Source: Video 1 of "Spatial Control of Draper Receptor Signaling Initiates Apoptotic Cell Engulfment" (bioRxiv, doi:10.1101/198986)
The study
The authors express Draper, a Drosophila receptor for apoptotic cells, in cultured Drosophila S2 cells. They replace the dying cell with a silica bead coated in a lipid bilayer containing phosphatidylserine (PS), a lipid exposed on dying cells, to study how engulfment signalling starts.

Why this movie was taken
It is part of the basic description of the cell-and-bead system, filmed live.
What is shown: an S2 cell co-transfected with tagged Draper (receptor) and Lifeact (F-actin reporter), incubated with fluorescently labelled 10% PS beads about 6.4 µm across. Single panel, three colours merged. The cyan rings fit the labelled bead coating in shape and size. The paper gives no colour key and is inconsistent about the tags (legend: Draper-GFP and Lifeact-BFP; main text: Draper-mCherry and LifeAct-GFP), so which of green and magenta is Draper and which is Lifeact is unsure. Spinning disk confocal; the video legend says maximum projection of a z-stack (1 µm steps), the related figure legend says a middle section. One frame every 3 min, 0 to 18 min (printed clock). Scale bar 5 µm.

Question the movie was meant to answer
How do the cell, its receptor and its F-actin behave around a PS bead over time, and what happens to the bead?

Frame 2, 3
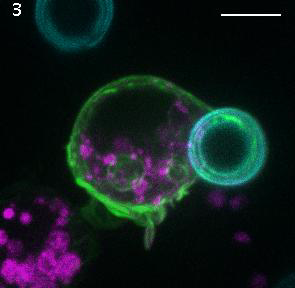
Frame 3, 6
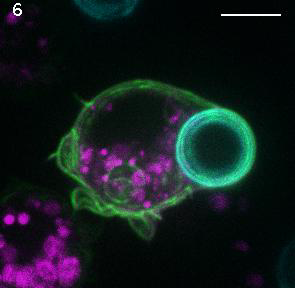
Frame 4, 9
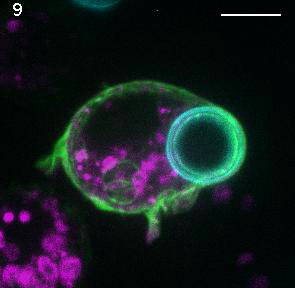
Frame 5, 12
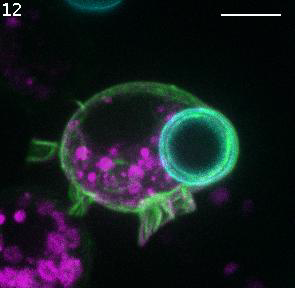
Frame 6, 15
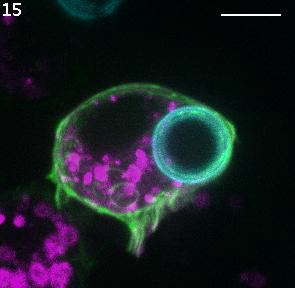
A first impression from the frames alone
The two reporters separate along protrusions: cortical reporter at the bases and ribs, vesicular reporter relatively enriched toward tips and some sheets. Seen: the finger at 3 min, the stalk at 9 min and the pleated fan at 12 min go from strong cortical reporter at the base to a paler mix with more vesicular reporter at the tip. At 18 min one part of the fan has cortical-reporter ribs, while the part nearer the bead is a pale mixed sheet. Known: ruffles contain F-actin inside a plasma-membrane sheet, and a surface receptor can label membrane where F-actin is sparse. Inference: this internal evidence favours cortical reporter = Lifeact and vesicular reporter = Draper, and suggests that distal folds are actin-poor. Caveat: if the colours were acquired one after another, a moving fold would be displaced between them.

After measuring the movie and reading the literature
Actin signal fades along stalks, receptor signal less
In one fly cell swallowing a bead, the actin label in several long folds on one flank drops by half or more from base to tip while the engulfment-receptor label drops much less, so the tips look relatively receptor-rich; why this happens was not tested.

What cannot be tested comes first: this is one cell in a compressed movie labelled as a projection, without raw slices, channel order, swapped tags or an inert membrane marker. Cause is therefore inferred.

The cell throws out ruffles and stalks on the flank between its bead and a neighbour. The reader saw them go from green at the base to pale or magenta at the tip. Measured along 12 hand-drawn axes, the magenta-to-green ratio rises in 11, and by at least 1.5-fold in 8: for example 0.43 to 1.42 in the 9 min stalk and 0.45 to 1.25 in the 18 min rib. One of 12, the 18 min bead-side sheet, falls. That sheet is nevertheless paler overall than the rib (1.07 against 0.72), as the reader said. Four stalks lie at nearly the same place and may be one structure, so the count overstates independence.

Randomly moving the axes leaves all 11 rises. Adding a random channel shift of up to 3 px leaves five strong (5th percentile at least 1.4), while four short or thin folds become unsafe. Constant-ratio images give 0.88-1.13 after compression and 0.81-1.26 after displacement. The strong cases reflect loss of green to 0.33-0.49 of base, with magenta keeping 0.71-1.02; no axis shows magenta rising by more than 2%. "Relative enrichment" is right; accumulation is not.

Measurements against a general rule: on the far flank two axes fall, two rise slightly and one is undetermined; in Video 5 four of seven rise, two fall and one is unusable. It has not been shown to repeat.

The reader's identity inference is right: Fig. S1C keys this movie as Draper magenta, Lifeact green and bead cyan. By eye the 3 min finger is already paler distally in that figure's single slice. That distal folds are actin-poor is plausible but untested: green reaches almost to the tips, and Lifeact is a binder rather than actin. The likeliest account (about 65%) is a membrane protein coating the whole fold over actin that thins outward; movement or projection could still contribute substantially (about 25%).

The paper plots Draper-actin separation only at PS-bound contacts; no ruffle measurement was found in the passages read. The nearest opened paper, PMC2682576, reports filopodia whose distal segments lack actin. What remains new is only this instance in one cell: real, ordinary, and low in interest.

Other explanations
(1) Movement between sequential channels, or projection of different z-levels, as a major contributor (about 25%). For: 4 of 12 axes are unsafe and 1 marginal under 3 px; acquisition order not stated in the passages read. Against: constant-ratio displacement reaches only 1.26, red and green ends differ by 0-3 px while ratios change over 25-45 px. Non-rigid movement within a stack could not be tested.
(2) Active Draper enrichment at tips (about 5%). Against: median red tip/base does not exceed 1.02 in any of 12 axes.
(3) JPEG, saturation or display scaling alone (about 3%). Against: null 0.88-1.13; base green saturation would weaken the gradient.
(4) Haze or debris (about 2%). Against: left-flank boxes have low ratios, 0.29-0.44; debris near the bead may add to the bead-side sheet.

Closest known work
Nearest opened: PMC2682576 (passages). Same: a membrane-associated label extends where F-actin is sparse or absent in distal segments (2.1% of filopodia by phalloidin, 5.2% by EM). Differs: B16F1 filopodia induced by an overexpressed membrane-bending I-BAR domain; here Draper and Lifeact in thick S2 ruffles during engulfment, with actin thinned rather than absent. Source preprint 10.1101/198986 (opened): same reporters, but separation at PS contacts. PMC2910478 (passages): actin-binding proteins differ along filopodia while actin persists, so a binder's gradient need not be an actin gradient. PMC8222282 (abstract only): CD45 pre-excluded from T-cell microvillus tips; opposite direction. What is left as new: only the instance, Draper against Lifeact along free ruffles of one S2 cell; not found in the searches made.

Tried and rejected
JPEG chroma smear alone: null 0.88-1.13. Rigid channel offset alone: null 0.81-1.26; 5 of 12 axes stay at or above 1.4 at the 5th percentile under random 3 px shifts. Correlation registration: unreliable, optima at the search limit. Tip enrichment of Draper: no axis above 1.02. My earlier statements narrowed: Video 5 is mixed, not reversed; 'far flank has no gradient' becomes 'mixed in 5 axes'; 'red flat' holds for the long stalks only. Video 4 outer-edge ratio: not consistently higher. A check profiles crashed; rerun in a check.

